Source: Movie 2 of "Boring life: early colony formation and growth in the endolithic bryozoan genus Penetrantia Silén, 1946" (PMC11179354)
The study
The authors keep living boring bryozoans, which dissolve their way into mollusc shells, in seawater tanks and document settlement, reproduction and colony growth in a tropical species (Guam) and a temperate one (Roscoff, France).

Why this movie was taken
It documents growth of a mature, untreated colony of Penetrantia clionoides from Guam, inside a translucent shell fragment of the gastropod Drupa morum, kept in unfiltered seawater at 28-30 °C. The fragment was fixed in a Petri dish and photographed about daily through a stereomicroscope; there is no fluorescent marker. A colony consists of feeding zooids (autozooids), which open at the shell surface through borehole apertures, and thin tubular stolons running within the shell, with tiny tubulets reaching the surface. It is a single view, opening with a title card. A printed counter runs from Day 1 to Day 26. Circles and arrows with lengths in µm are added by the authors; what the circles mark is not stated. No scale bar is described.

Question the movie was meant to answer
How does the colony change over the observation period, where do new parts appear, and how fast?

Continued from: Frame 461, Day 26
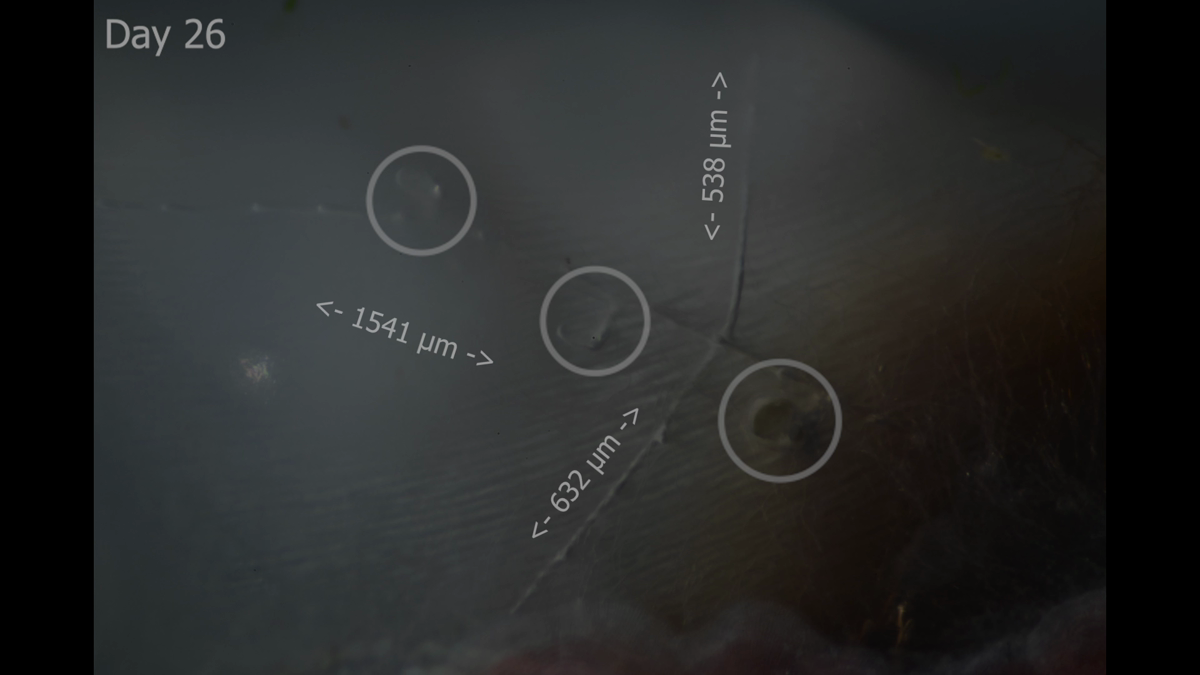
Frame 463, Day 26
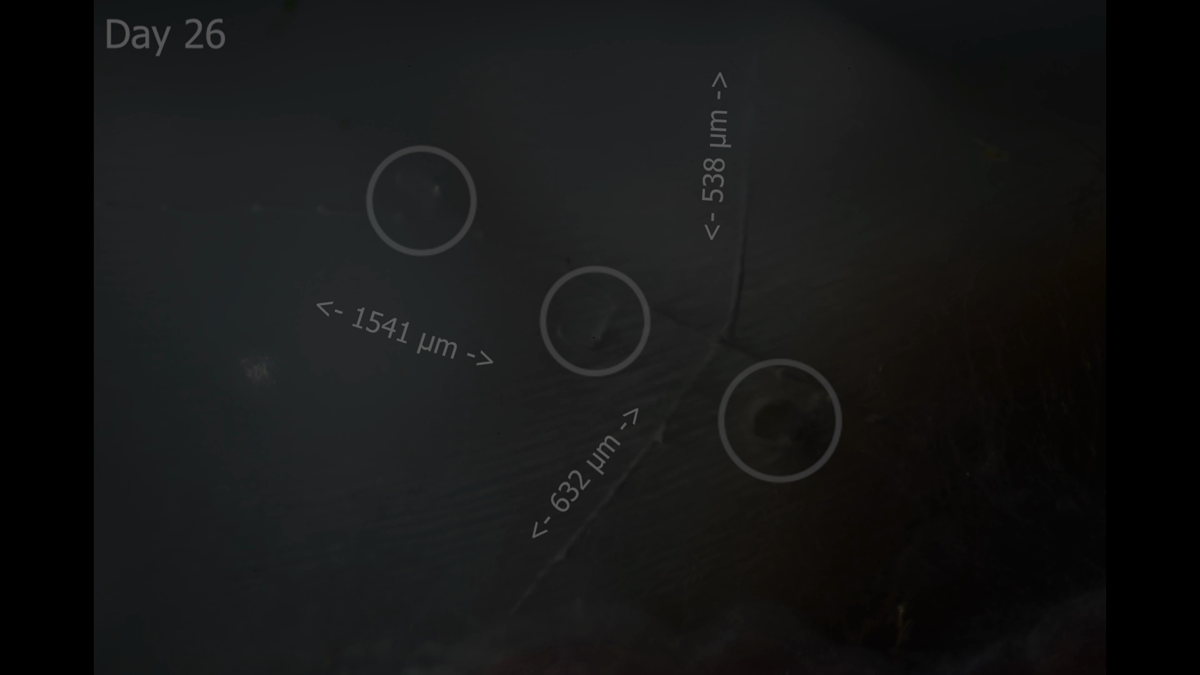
The colony does not change over this last interval: the counter stays at Day 26, and the first zooid, the two younger buds and the stolons keep their positions while the picture fades further. The loss of the faintest nodes and marginal filaments is the fade-out, so it says nothing about their health.

Tip growth opens new shell in which the colony can later build at several kinds of site, but what decides whether a site becomes a node, a branch or a zooid cannot be read from unlabelled daily images.

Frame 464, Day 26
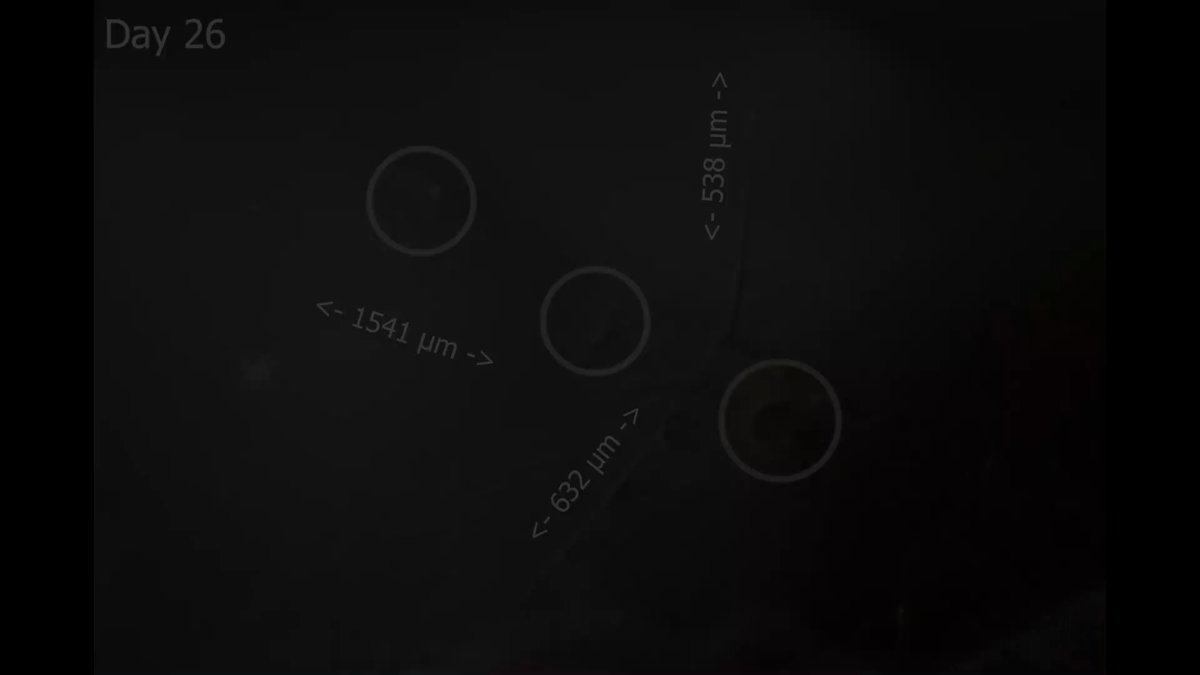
The colony does not change here. The counter stays at Day 26, and the first zooid, the two younger buds and both laterals keep their places as the picture fades almost to black. The main stolon and the nodes beyond the third bud are now nearly lost to the fade, which says nothing about the living tissue.

The colony ends with only three zooid sites along about 1.5 mm of new main stolon and none recognised on the laterals, so in these 26 days it spread thinly rather than filling space. Reaching far before building many feeding units may help a borer claim unoccupied shell, but that is a guess. The laterals may simply be too young to have budded, and only a longer record could tell.

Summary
*Penetrantia clionoides* grows as a shared network inside shell: thin stolons lengthen at their tips, probably by dissolving carbonate ahead of them, and form branches and zooid buds on tube already laid down. On Day 1 one short stolon carried several nodes, probably tubulets. By Day 8 its end facing paler shell had advanced 346 µm, while the older nodes kept their spacing. The first bud, labelled on Day 9, widened from a prong to a sac by Day 12-13 and a round body about 110-120 µm wide by Day 16. Its face became a pale rim around an oval, probably the borehole aperture, by Day 21, and the oval darkened until Day 26. The authors mark "Protrusion" there on Day 23, but no tentacles were resolved, so feeding was not shown. Paired laterals appeared around Day 13 at one node and became long stolons. A second bud appeared as a prong on Day 18 and formed a loop-like chamber by Day 21; a third was labelled on Day 23. New nodes appeared where the main and one lateral tip had recently been.

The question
The movie answers this partly: clearly for where parts appear, less firmly for how fast. The colony changes from one stolon (Day 1) to a cross-shaped network with a young zooid (Day 16), then three long axes and two younger buds (Day 25). Stolons extend at their tips; branches and buds arise behind the main tip. By Day 26 the authors give 1541 µm for the main axis and 632 and 538 µm for the laterals, averaging roughly 62 and 40-50 µm per day if the main total starts at Day 1 and the laterals around Day 13. From bud to labelled protrusion the first zooid took about 14 days. Faint tips, tilt and the view's edge limit daily rates.

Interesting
1. Visible tips seem to stop where nodes later appear: the main one on Days 8-9, 13-15 and 16-17, and the laterals on Days 20-22 and 22-23. A related species has stolons divided by septa into separate units (PMC11024686), so each tip may finish one unit before starting the next. Alternatively, tube between nodes may run too deep to see. Moderate confidence in the pattern, low in the cause. The authors' increments suggest a jump from 41 to 80 µm per day at Day 15, but tube lay about 150 µm past their Day 15 point a day later, so most of that jump is probably a missed tip. Hourly imaging and micro-CT would test both.

2. The second bud broadened slowly: eight days after appearing it was an open loop, whereas the first was round within about seven and the third formed a loop within three. Buds may compete for resources, lie at different depths or develop differently by position. Moderate confidence in the difference, low in the cause. Longer imaging and selective removal of neighbouring buds would help.

3. The laterals arise as an opposite pair from one node, whereas the second and third buds arise singly between nodes. Stolon and zooid fates may therefore be set differently at the start. The pattern is clear, but there is only one crossing here; a related species also has secondary stolons leaving a leading stolon at right angles (PMC11024686). Surveying many colonies and staining dividing cells in young laterals could show whether it is a rule.

